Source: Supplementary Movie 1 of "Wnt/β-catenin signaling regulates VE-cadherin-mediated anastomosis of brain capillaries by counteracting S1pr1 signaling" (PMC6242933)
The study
The authors film living zebrafish embryos and block Wnt signaling at chosen times to test what it does while capillaries form in the hindbrain. These capillaries, the central arteries (CtAs), arise from a pair of vessels called the primordial hindbrain channels.

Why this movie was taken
It is part of the basic description of Wnt reporter activity, in an embryo without Wnt inhibition. The embryo is Tg(14TCF:loxP-STOP-loxP-dGFP), injected with cre mRNA so that the reporter can work in all cells, not only in vessels. Destabilized GFP (dGFP, putative half-life about 2 h) marks active Wnt signaling and appears to be the white/grey channel. Endothelial cells carry membrane mCherry from kdrl:ras-mCherry (red). Single panel, confocal time-lapse, one stack every 30 min, starting at around 28 h post fertilization; the related figure is a dorsal view, anterior to the left. The scale bar label and the small printed clock are not clearly legible.

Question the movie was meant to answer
Is the Wnt reporter on in the endothelial cells of these hindbrain vessels, and does its signal change over time?

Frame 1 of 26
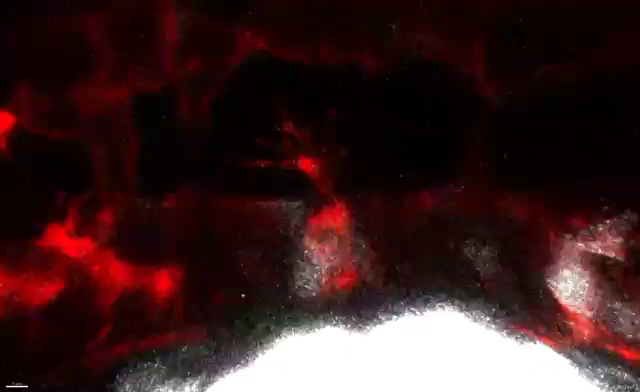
Endothelial cells are starting to build the hindbrain's first internal capillaries. From work in zebrafish, CtAs arise when cells leave the paired primordial hindbrain channels beside the brain, drawn largely by VEGF, and invade the neural tissue; tip cells lead, stalk cells follow, and the sprouts later connect to the basilar artery and to each other. Neural Wnt7 ligands, received through Gpr124 and Reck, activate β-catenin in these cells, favouring brain entry and later barrier properties. Here dGFP reports that transcription, and its roughly 2 h half-life should let the signal fall within a few hours of the pathway switching off, though with a lag.

One sprout already extends from a thick base into the avascular tissue, its tip fanning out fine filopodia-like processes that are probably sensing guidance cues. dGFP overlaps its base and spills beside it, while the tip shows little; a more posterior vessel overlaps stronger dGFP, and the strongly mCherry-positive anterior vessels show almost none. Wnt activity therefore seems uneven among vessels. Because cre frees the reporter in every cell, some overlap could come from neighbouring cells or other depths. The saturated dGFP domain alongside is a strongly Wnt-active non-vascular tissue, possibly the otic region.

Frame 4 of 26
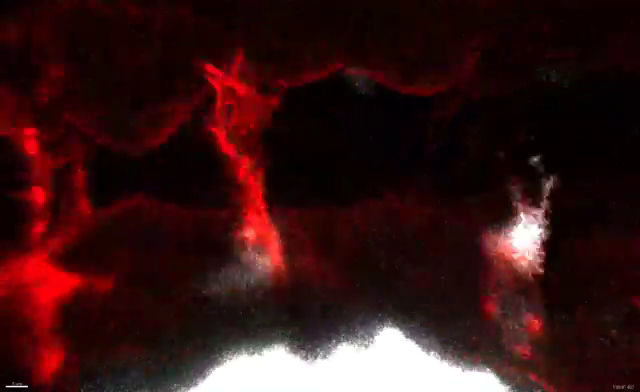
The hindbrain sprouts are advancing into the neural tissue, and they differ in Wnt output. Over about 1.5 h the central sprout's endothelial cells extend across the avascular gap, mostly in the last hour, and the forked tip now reaches the arched mCherry-outlined boundary opposite. Whether it has joined another vessel is unclear. Its dGFP stays low and confined to and beside the base, so this sprout advances without detectable reporter at its tip. The anterior vessel also sends processes inward, again with almost no dGFP.

In the posterior sprout, dGFP fills the leading part while the mCherry-rich stalk has less. The front cell then becomes compact and very bright, with dGFP filling its fine protrusions. That makes a Wnt-active tip cell likely, although a neighbouring non-vascular cell is not excluded. The jump comes within one 30 min step, but dGFP summed over the sprout rises only by roughly a tenth, so most of it is probably existing dGFP concentrated as the cell contracts, with little new transcription needed.

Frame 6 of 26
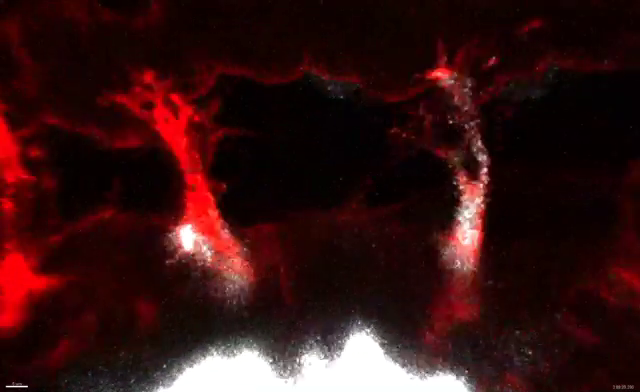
The posterior sprout's Wnt-active leading cell turns from compact to strongly elongated and crosses the avascular gap within about an hour. It first lengthens two thin processes. By the current frame dGFP runs in a speckled strand from the stalk to the opposite boundary, where an mCherry-rich tip has arrived and fine side processes probe anteriorly. Because dGFP travels along the growing mCherry-labelled sprout, an endothelial tip cell is now the better reading. Its dimmer signal does not require Wnt to have switched off: the same dGFP is spread through a longer, thinner cell, and one hour is only half the reporter's half-life.

In the central sprout, a cell beside the base brightens over both steps and puts out short protrusions, some overlapping mCherry. It may be a trailing endothelial cell raising Wnt output as it joins the stalk, though a neighbour remains possible. The leading cell keeps reshaping its branches without clear dGFP, so reporter activity is not tied simply to tip position.

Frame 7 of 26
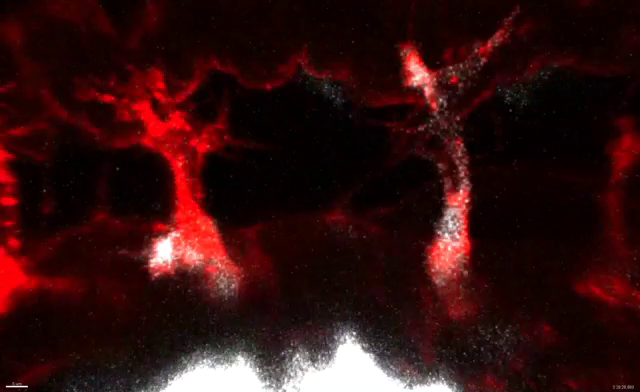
The posterior sprout's leading end has pushed past the arched boundary and forked, a typical step when tip cells search for a vessel to join. One branch is short and thick, the other long and thin, and dGFP lies along both with mCherry, which strengthens the endothelial reading. They could be two arms of one cell or two cells. dGFP is bright again where the short branch is compact, so the earlier dimming was probably dilution through a stretched cell rather than Wnt switching off. Another dGFP patch remains in the stalk, so reporter activity is not confined to the front.

In the central sprout, the strongly dGFP-positive cell at the base now has mCherry around its edge and sends a fine process anteriorly. It is more likely a Wnt-active endothelial cell, not a neighbour, perhaps starting a side branch or joining the stalk. Ahead of it, the stalk slims as the tip spreads into more branches, still without clear dGFP.

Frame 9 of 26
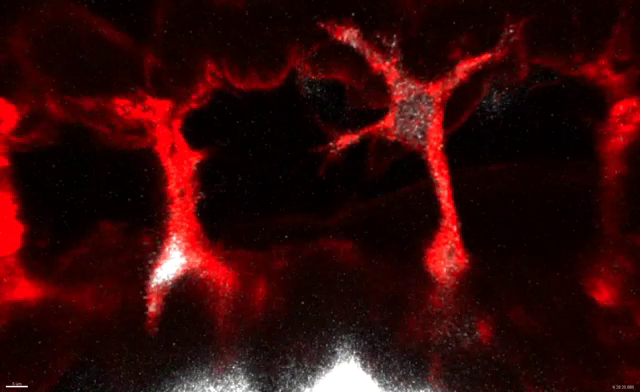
The posterior sprout's leading cell appears to be pulling its cell body forward after its protrusions. The dGFP-filled swelling in the stalk is gone within one 30 min step, and a similar body sits at the fork, outlined by mCherry and probably containing the nucleus. It then rounds out, with three arms radiating from it: two beyond the arched boundary and a new one reaching anteriorly. Behind it the stalk narrows to an mCherry-rich strand with about half the body's dGFP, still anchored at a bulbous dGFP-containing base. This corrects my reading of the stalk patch as separate activity: it was more likely this same cell's body, though a second cell moving up remains possible. The sprout's summed dGFP falls by about a quarter over the hour while mCherry does not, so spreading alone does not explain its paler look; reduced Wnt output or bleaching probably adds.

In the central sprout, the Wnt-active basal cell elongates and wedges into the stalk, supporting an endothelial follower cell, and weak dGFP now runs ahead of it up the stalk, probably in a thin front process. Beyond, the tip loses its posterior side processes and aligns along the boundary as the stalk thickens, suggesting consolidation, still without clear dGFP.

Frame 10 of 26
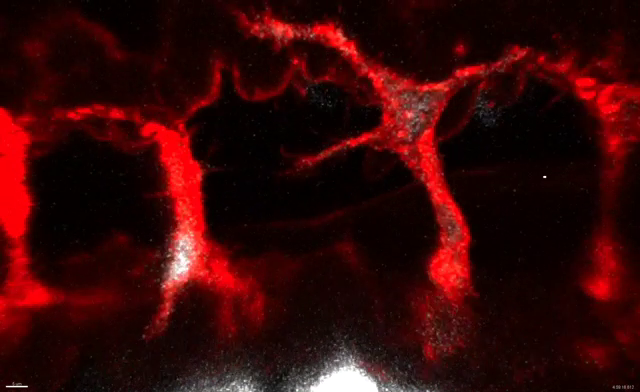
The sprouts are shifting from crossing the tissue to seeking partners while Wnt-active cells follow in their stalks. In the posterior sprout, the leading cell lengthens all three arms in 30 min. One reaches well anteriorly beyond the boundary, and another nearly meets processes from the next posterior vessel, which may be an early contact, though nothing here shows fusion or a lumen. The body stays at the fork, now drawn into a triangle, probably under tension from the arms. Weak dGFP persists along its thickened stalk, and a weakly dGFP-positive, mCherry-labelled patch becomes clearer below the base. Follower endothelial cells may be entering from the parent vessel, although the deeper patch could be partly out of focus.

In the central sprout, the Wnt-active follower lines up along the stalk, trailing one thin process while weak dGFP, probably in a front process, extends into the stalk's upper part. Its dimmer dGFP is not explained by stretching alone, because the summed signal falls by about a fifth; reduced output or bleaching could contribute. Ahead, a beaded mCherry strand now nearly bridges the sprout's tip to the anterior vessel, still without clear dGFP.

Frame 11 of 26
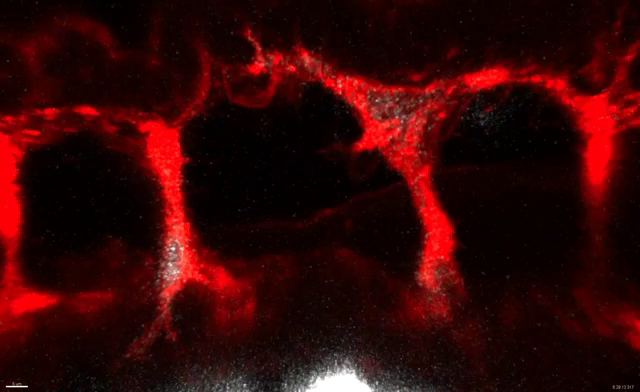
The posterior sprout's leading cell is committing to a partner. In 30 min its posterior arm becomes a thick, continuous mCherry bridge to the next posterior vessel, making stable contact likely, though junctions and a lumen cannot be judged here. Its inward-pointing anterior arm shrinks to a stub, while the arm beyond the boundary persists with a shorter, finer tip. Selective retraction after contact is common in joining sprouts. The cell body broadens along the boundary, and dGFP spreads through it, so the front stays Wnt-reporter positive.

Behind it, the weakly dGFP-positive patch below the base now sits within the base, and the mCherry-rich bulge has shifted up the stalk. This supports follower cells entering from the parent vessel. The next posterior vessel similarly fills out near the junction as its base fades, perhaps from cell movement.

The central sprout's bridge to the anterior vessel looks more continuous. Its follower's body hardly advances, while weak dGFP, probably in its front process, extends slightly farther up the stalk. The follower's summed dGFP falls by about a third without covering more area, so reduced Wnt output becomes more plausible than spreading, although bleaching could contribute.

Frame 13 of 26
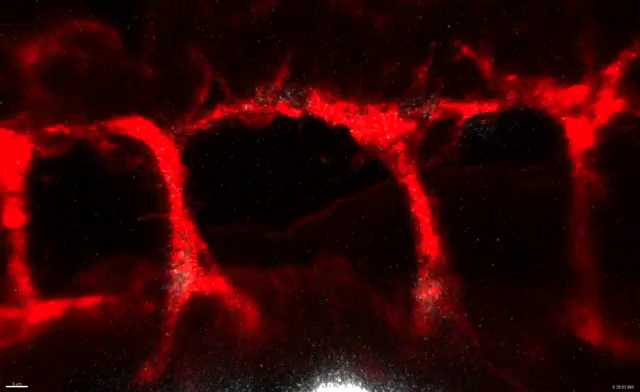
The posterior sprout's leading end is now joining in both directions, turning separate sprouts into an arcade. Its anterior arm drops onto the boundary as a thin mCherry arch reaching the central sprout's tip within 30 min, then thickens; fine processes still probe from it, and fusion or a lumen cannot be judged. The inward stub is gone.

Wnt-reporter-positive cells appear to leave the junction along these connections. dGFP first splits into patches either side of the fork, then lies within the arch and at the start of the posterior bridge, while the fork becomes mCherry-rich with little dGFP. Two cells, perhaps sisters, or dGFP-low followers moving in would explain this. The posterior bridge's mCherry is weak at that patch, so the link I called likely stable may still be remodelling.

At the posterior base, dGFP becomes more compact and brighter, consistent with an entering Wnt-active follower. The central follower's body stays low in the stalk, but weak dGFP, probably its front process, reaches the stalk's upper corner midway through before fading. Its summed dGFP drops by more than half in the hour, as does the posterior sprout's. A small non-vascular dGFP patch beside the fork also halves, so the loss is not specific to vessels and bleaching may contribute along with falling Wnt output.

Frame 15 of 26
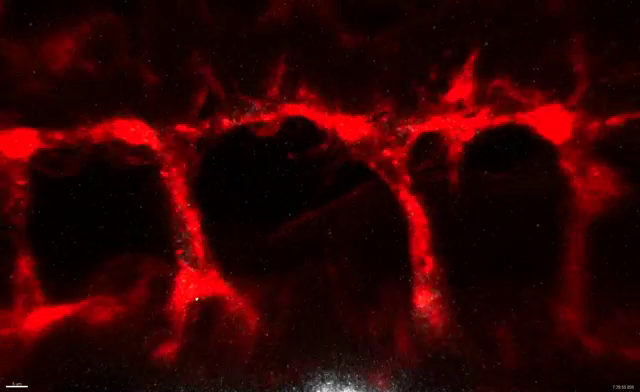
The endothelial cells are consolidating the arcade, shifting material from the stalks and fork into its links. The posterior bridge, whose mCherry was weak beside the dGFP patch, fills in within 30 min and then thickens, so my doubt about it weakens. At the next posterior vessel, a looped junction condenses into one compact mass, probably by merging strands or a cell body arriving, and a bulge appears on its stalk. Meanwhile the posterior sprout's fork and the central sprout's corner become thin and patchy, suggesting cells are still moving and junctions remodelling. The network is still sprouting too: the bridge sends one process back into the avascular space, and a broad spike lies across the boundary.

dGFP dims in the arch, fork and bridge over an hour, leaving traces. The central follower loses its compact bright body, and its faint signal is strung along the whole stalk, consistent with a cell stretching out there. The summed dGFP of both sprouts halves while mCherry holds steady, so a simple depth change is an unlikely explanation. Declining Wnt output in the joined cells is plausible, but the non-vascular dGFP keeps fading too, so bleaching could contribute.

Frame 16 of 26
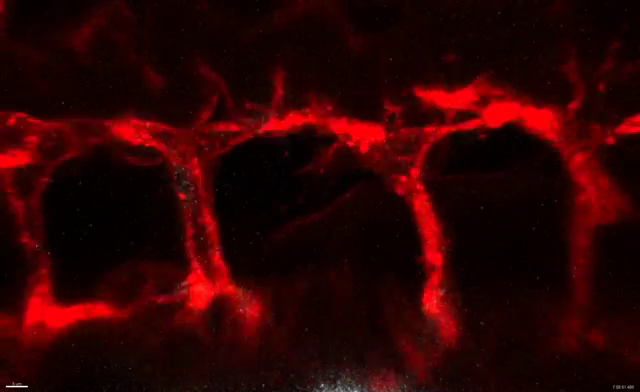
The central sprout is probably opening a lumen, the step that turns a cord of endothelial cells into a tube able to carry blood. Within 30 min its stalk widens, and membrane mCherry now marks two parallel walls around a dimmer core that flares at the boundary; the anterior vessel's junction opens similarly. The thin, patchy corner I read as remodelling may partly have been early hollowing. Two adjacent strands could look alike, and no flow is visible.

The posterior bridge is still rearranging. The compact mass at the next posterior junction becomes two bodies farther along the bridge, consistent with cells migrating anteriorly, though division is possible. The process entering the avascular space disappears, leaving a smooth arch, while the spike beyond the boundary flattens alongside the bridge.

dGFP remains faint. Its trace in the central stalk now lies near the boundary, suggesting the follower has advanced while retaining some reporter; traces at both sprout bases show that vessel-associated signal has not vanished.

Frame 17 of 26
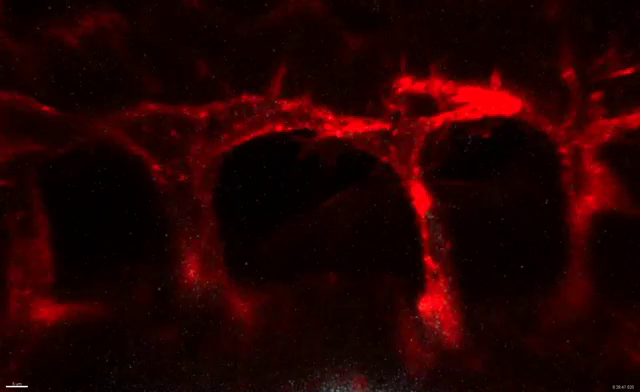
The lumen is probably inflating and spreading through the arcade from its anterior side. Within 30 min the central stalk becomes a broader, paler column, its junction flares, and the arch toward the posterior sprout now shows two mCherry walls around a dim core. The anterior vessel's lower part also broadens. Expansion would stretch the endothelial cells thin, which fits the drop in mCherry, although a shift in depth could add to it. This strengthens the lumen reading over two parallel strands, but no flow is visible.

The posterior sprout lags: its mid-stalk thins to a beaded strand between two swellings, probably cell bodies redistributing. Faint dGFP now lies alongside that strand as well as at its base, perhaps a Wnt-active follower moving up. The bodies in the posterior bridge merge and extend anteriorly, enclosing a small loop at the junction.

In the central sprout, dGFP disappears near the boundary and remains in a compact patch low in the stalk. Thinning may hide some, so this alone does not show Wnt switching off.

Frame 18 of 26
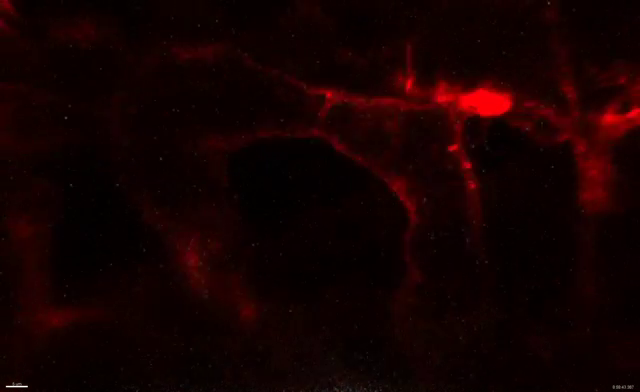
The posterior sprout now appears to be inflating too: within 30 min its beaded stalk opens into a wide space between two thin mCherry walls, and both swellings disappear. The arch also balloons, its far wall bulging beyond the old boundary. Such rapid, connected widening fits pressurised fluid or blood entering from already open vessels, although no flow is visible. This updates my reading that the posterior sprout lagged; its strand was probably about to open.

A short mCherry strand crosses the widened junction, perhaps a cell-cell partition between lumens that have not fully merged. In the posterior bridge, the elongated bodies condense into one rounded, very bright mass, perhaps a cell rounding for division or contracting, while the link beyond it stays thin.

dGFP beside the posterior stalk is now almost undetectable; only a faint trace remains low in the central stalk. Declining Wnt output is plausible, but stretched cells and dimming of even the non-vascular dGFP domain, suggesting depth change or bleaching, weaken that inference.

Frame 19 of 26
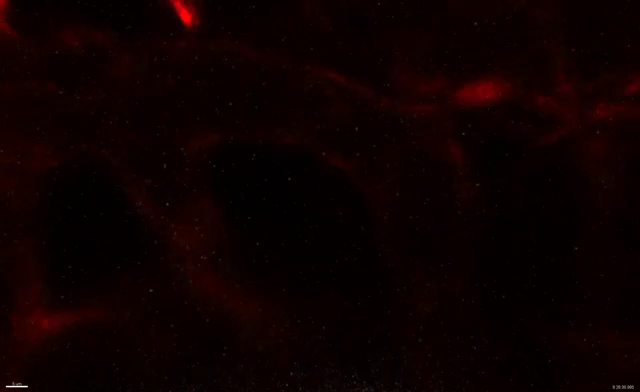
The arcade is probably still expanding as one open network, with the lumen now broad in the posterior sprout. Its anterior wall bows further into the avascular space and its posterior wall fades to a short segment, so the stalk reads as a wide, pale column. The mCherry strand across the junction can no longer be seen, leaving one smooth outer wall. If that strand was a partition, the lumens may have merged, although mCherry drops across the whole field, so it may simply be too dim to detect.

The compact mass in the posterior bridge stays a single oval, with no sign of division, which weakens my suggestion of rounding for mitosis. Beyond it, the link to the next posterior vessel remains thin and frayed, apparently the least open part.

No vessel-associated dGFP is clear above the noise. Because mCherry and the non-vascular dGFP domain have faded too, focus or depth probably contributes, and this interval cannot show that Wnt has switched off.

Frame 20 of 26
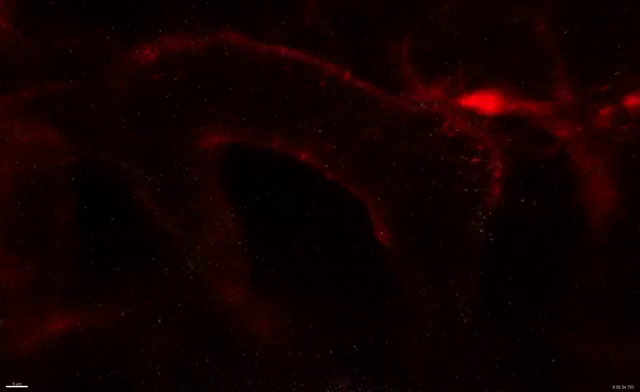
The arcade's endothelial cells are closing its weakest link while the open vessels probably keep inflating. Within 30 min the compact mass in the posterior bridge becomes a wedge and extends a thick mCherry process posteriorly, so the frayed gap becomes a nearly continuous cord to the next posterior vessel. This is probably one cell elongating to reinforce the connection; it remains single, further weakening the mitosis idea, and the cord shows no lumen. The next posterior vessel's stalk also becomes broader and clearer.

The posterior sprout's posterior wall, now distinct from the bridge downward, lies farther from its anterior wall, consistent with widening. Its arch has two sharp walls around a wide dim core, both displaced inward, partly by tissue shift.

Because mCherry recovers, focus or depth probably contributed to the previous dimming. dGFP does not recover with it, leaving only a few specks beside the posterior wall, barely above noise. Reduced Wnt output fits, but the non-vascular domain is nearly undetectable too, so dGFP loss is not specific to vessels.

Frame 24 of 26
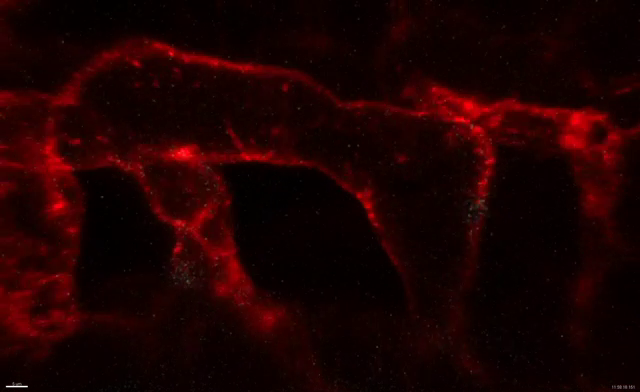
The arcade's lumen is probably unstable, collapsing and reopening as the vessels adjust to filling. The arch first narrows and the posterior sprout rounds into a closed dome; by an hour, mCherry membranes divide it into chambers. Within the next 30 min these partitions vanish and arch and sprout form one wide tube again, so my earlier suggestion of merged lumens was premature. The central stalk instead constricts to a crossed neck beneath the arch. In other zebrafish brain vessels, lumen collapse can precede pruning, but this neck could reopen too.

The posterior bridge is maturing: mCherry walls separate around a dim core, a ring forms at the far junction, and the compact mass finally flattens, probably as its cell spreads around an opening lumen.

dGFP is again clear in two small patches, along the posterior sprout's posterior wall and low beside the central stalk. Its earlier near-loss was therefore partly optical. Persistence over about one half-life suggests weak continuing Wnt output in a few vessel-associated cells, probably endothelial, although residual protein could contribute.

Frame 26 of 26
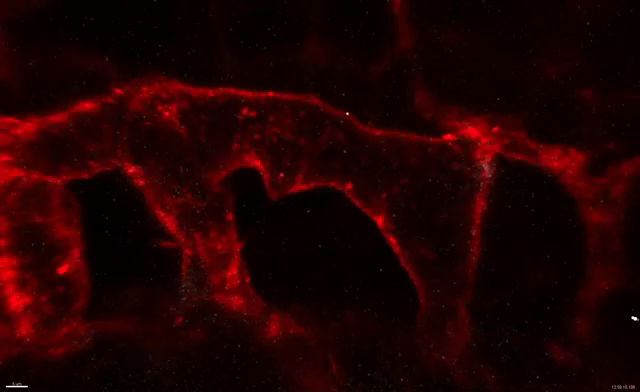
The central sprout's endothelial cells reopen its connection to the arcade, so the crossed neck I linked to possible pruning was probably transient collapse or rearrangement. Within 30 min its walls separate below a remaining mCherry partition; by the end that partition is gone and the stalk flares into the arch. The cross-wall toward the anterior vessel also disappears, leaving one broad, apparently continuous space. Pressure from filling and junction remodelling probably act together, though no flow is visible. A narrow avascular notch now indents the arch beside the stalk, as if its wall were still being reshaped.

The posterior bridge becomes narrower and loses its clear ring, so the opening I inferred there is not secure.

dGFP fades slightly low beside the central stalk. The posterior wall's patch shifts up toward the junction in the last 30 min and brightens by about a third, consistent with one reporter-positive endothelial cell moving along the wall. The opposite changes in one field suggest more than an overall imaging drift, although local depth could differ. Over the movie, reporter activity is uneven among vessel-associated cells and strongest during sprouting; its later decline fits falling Wnt output, but imaging depth and bleaching prevent a firm measure.

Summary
Endothelial cells build hindbrain capillaries by sprouting, joining and opening lumens. In other work, VEGF guides this invasion and Wnt7 supports brain entry. Times count from the first frame; the printed clock runs about half an hour later. A central sprout had already entered the avascular tissue at 0 h and reached the opposite boundary by 1.5 h. The posterior sprout, led by a dGFP-positive cell, crossed by 2.5 h, and its cell body reached the fork by 3.5 h. Between 5 and 6 h its arms linked to the next posterior vessel and to the central sprout, forming an arcade that thickened by 7 h. From about 7.5 to 8.5 h, stalks and arch widened between thin mCherry walls, probably inflating lumens. Partitions appeared at about 10.5 h and a constricted neck by 11.5 h; both had cleared by 12.5 h, leaving a broad, apparently continuous space. No flow was visible. dGFP was strongest during sprouting, fell from about 3 h, and ended as small patches.

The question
The movie answers yes for some endothelial cells, and partly for the change. dGFP fills the posterior leading cell's mCherry-outlined body (frames 6, 7 and 9) and a follower at the central base (frames 7 and 9), with weak signal extending up the central stalk to its corner by frame 12. The central tip shows no clear signal while crossing. Summed vascular dGFP falls about tenfold between frames 7 and 15 while mCherry does not, then is nearly undetectable at frames 18–20, when mCherry is dim too. Two small patches are visible again from frame 21 to the end, so weak reporter remains after lumens open. Falling Wnt output fits, but non-vascular dGFP fades over much the same period. The early fall halves about every 1.2 h, faster than the putative 2 h half-life, so bleaching or display scaling probably contributes. A few vessels in one embryo give no firm measure.

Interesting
1. Neighbouring leading cells differ: the posterior one is dGFP-rich, the central one lacks clear signal (frames 4–9). In zebrafish mosaics, tip cells needed Gpr124/Reck/Wnt signaling while stalk cells could lack it [PMC4456509], so a tip cell without any Wnt signaling would be unexpected. Mosaic cre recombination, earlier signaling whose dGFP has decayed, or output below detection could explain it. The difference is fairly sure, its cause is not. Test with a recombination marker or a non-floxed reporter.

2. dGFP starts to decline before the sprouts are linked, falling by over a third between frames 7 and 10, and continues through joining, before obvious inflation. Contact therefore cannot be the only trigger; advance into the tissue or maturation may lower Wnt output. Confidence is low because non-vascular dGFP also fades. Test with a nuclear dGFP reporter normalised to a stable endothelial protein, comparing joined and unjoined sprouts.

3. Vessels widen within 30 min steps, then partition and reopen (frames 16–26). The paper's control movie also shows capillaries widening quickly and cross-walls inside them, so chambers need not mean failure. Unstable pressure or junction rearrangement could do this. Widening is clear; lumen collapse is only moderately likely. Test with faster imaging, an injected plasma dye, a junction marker and reversible heart arrest.

